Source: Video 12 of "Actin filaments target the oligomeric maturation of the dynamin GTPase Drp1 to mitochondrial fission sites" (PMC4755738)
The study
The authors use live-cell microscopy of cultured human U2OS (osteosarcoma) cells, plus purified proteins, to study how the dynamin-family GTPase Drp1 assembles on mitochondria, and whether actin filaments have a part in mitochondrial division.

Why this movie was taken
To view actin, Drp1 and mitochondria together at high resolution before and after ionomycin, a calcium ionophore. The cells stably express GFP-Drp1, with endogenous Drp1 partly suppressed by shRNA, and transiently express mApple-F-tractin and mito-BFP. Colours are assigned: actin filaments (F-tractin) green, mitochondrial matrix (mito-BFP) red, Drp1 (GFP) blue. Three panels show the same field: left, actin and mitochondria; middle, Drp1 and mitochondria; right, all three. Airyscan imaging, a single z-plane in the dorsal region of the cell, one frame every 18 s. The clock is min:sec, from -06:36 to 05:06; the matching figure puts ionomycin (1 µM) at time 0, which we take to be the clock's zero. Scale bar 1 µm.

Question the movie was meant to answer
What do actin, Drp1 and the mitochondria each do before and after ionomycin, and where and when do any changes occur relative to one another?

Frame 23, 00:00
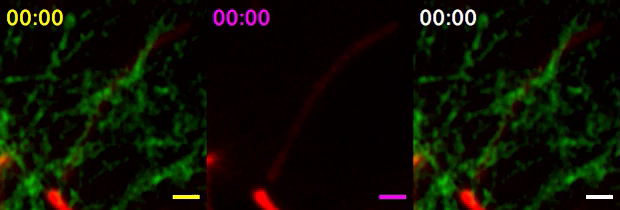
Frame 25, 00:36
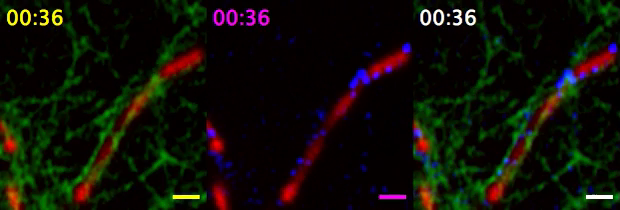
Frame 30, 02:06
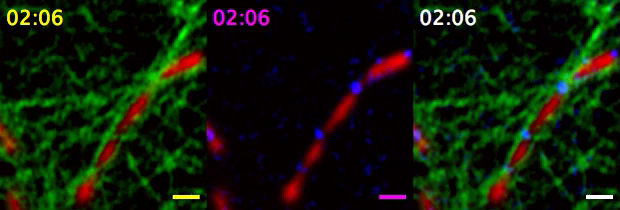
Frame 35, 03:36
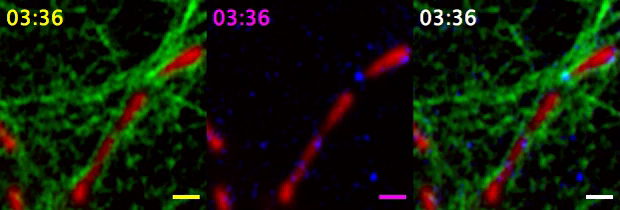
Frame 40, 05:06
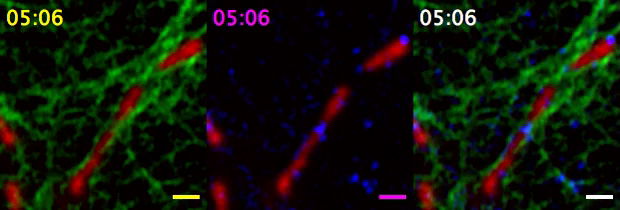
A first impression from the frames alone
Neighbouring necks relax in the same 18 s interval in which the matrix parts at the crossing. Seen: at 03:18 the arm still has two narrow necks with compact Drp1 puncta. At 03:36, when the gap opens at the crossing, the neck nearer the rear is clearly refilling, the mid-arm Drp1 has broken into small puncta, and the arm looks more like an even rod. Flanking F-tractin is only slightly lower. The notes treat these as separate fates, but their timing coincides. Inference: the sites may be mechanically coupled. Parting at one neck could release axial tension or matrix pressure, so that matrix flows back and Drp1 falls off the others, making division winner-takes-all. A shared calcium decline or a small focus change at that moment could produce the same coincidence, and this is one event.

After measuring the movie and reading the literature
Far neck refills around a split; near stays narrow
In one calcium-stimulated mitochondrion that split at one of three pinches, the farther pinch refilled gradually from about the final stages of the split while the nearer pinch stayed narrow and regained its Drp1, so this single event does not show that one split releases the other pinches.

The tests that would establish coupling are missing: this is one mitochondrion, one parting and two undivided necks, in one plane at 18 s steps, with no calcium sensor, outer-membrane marker or undivided multi-neck control. None of five other movies supplies one.

After ionomycin the arm carries three pinches: at an actin-bundle crossing, mid-arm and near the rear. The reader thought that when the crossing parted, between 03:18 and 03:36, the other two relaxed together.

One of the two does refill. The rear pinch first rises clearly above its earlier range at 03:18, as the crossing loses most of its remaining matrix, and keeps filling until the end. Fits allow a start up to about a minute earlier, but depend on the baseline. The timing is therefore near the parting, without being confined to the named interval.

The other does not reopen then. The mid-arm pinch, nearest the cut, has matrix levels of 32.4, 33.6 and 34.8 across 03:18-03:54. Its contrast does soften slowly, mainly because the neighbouring beads dim. Its Drp1 falls by half in the named interval, but is back by 04:30, and some had only slid rearward. Drp1 signal away from mitochondria fell 24% in the same interval, its largest fall of the period, so part of the dip may be field-wide. The brightest free puncta brightened, so it is not simply lost gain.

The two pinches also differ in actin. F-tractin beside the rear pinch falls below its early level before the gap, while beside the mid-arm pinch it is steady until the last frame. That suits independent, locally set constrictions, my leading reading at about 45%. It does not prove it: the crossing's own thinning predicts rear refill as well as actin does, and so nearly does elapsed time. Mechanical release remains possible at about 25%: the cut end recoils about 0.2 µm and returns, and membrane beside the cut rounds up in two of two 3D-SIM movies, although in Video 7 a second constriction on the daughter survives. 'Winner takes all' is not supported, because the nearest neighbour keeps its pinch and recovers Drp1.

The paper pictures this sequence to 216 s in Figure 6-figure supplement 4 and says two sites do not divide, but passages read do not discuss the refilling. Reversible matrix beading is known (PMC5472732; review PMC13627768). What is left as new is a timing detail from one event.

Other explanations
1. Mechanical release by parting (about 25%). For: rear refill first leaves its range at f34 as the crossing empties; cut end recoils 114.9 to 109.1 px (about 0.2 µm, f34-36), returning by f38; nearby membrane rounds up after 2 of 2 3D-SIM cuts. Against: 1 of 2 necks, the one nearest the cut, does not reopen clearly; middle-bead flattening starts by f31-33; refill continues after the recoil reverses; Drp1 returns within 54 s; the second constriction in Video 7 survives. Tests needed: laser cut, fast imaging, outer-membrane marker; not possible here.
2. Shared calcium/actin decline or field-wide Drp1 dip (about 15%). For: off-mitochondrion GFP also falls 24% at f34-35; the burst in Figure 6A decays over minutes. Against: field actin 41-43 to 38 only; dip is larger at the mid-arm site (51%); mitochondrial Drp1 in Figure 6C is not falling at 200 s. No calcium sensor.
3. Reversible matrix or inner-membrane pearling (about 10%). Only matrix is labelled.
4. Focus or z-tilt (about 5%). Sharpness steady at f34-36, but rear bulb drifts late.

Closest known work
Nearest: PMC4755738 (source, opened) pictures this event and reports undivided Drp1 constrictions and reversible merging; what is left is only the timing of one neck's refill and the return of Drp1, in one event. PMC5472732 (opened): repetitive, reversible bead-on-a-string constriction of the matrix compartment, calcium-linked, before division; neurons and other cell lines, no actin and no sibling-neck timing at scission in passages read. PMC13627768 (opened, review): pearling commonly reversible; no sibling-neck test in passages read. PMC10998583 (opened): extending tubules divide or retract. PMC11617631 (opened): theory, ruptured tubes retract under tension; no multi-neck case in passages read.

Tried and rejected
Neck FWHM: at the resolution limit. Left-edge mitochondria as undivided controls: cropped by the frame and their Drp1 flickers. Drp1 around fission in Videos 1 and 2: swings too large to use. Step versus line fits for rear refill do not separate cleanly; hinge onset depends on baseline. An earlier claim of mine that actin loss clearly precedes and explains refill was narrowed: the crossing signal predicts refill as well, and the halving rests on the f29 peak. An earlier claim that off-arm Drp1 argues against any field-wide dip was withdrawn: mean off-arm GFP falls 24%. Literature searches found no report of sibling necks relaxing at scission; they match titles and abstracts only.

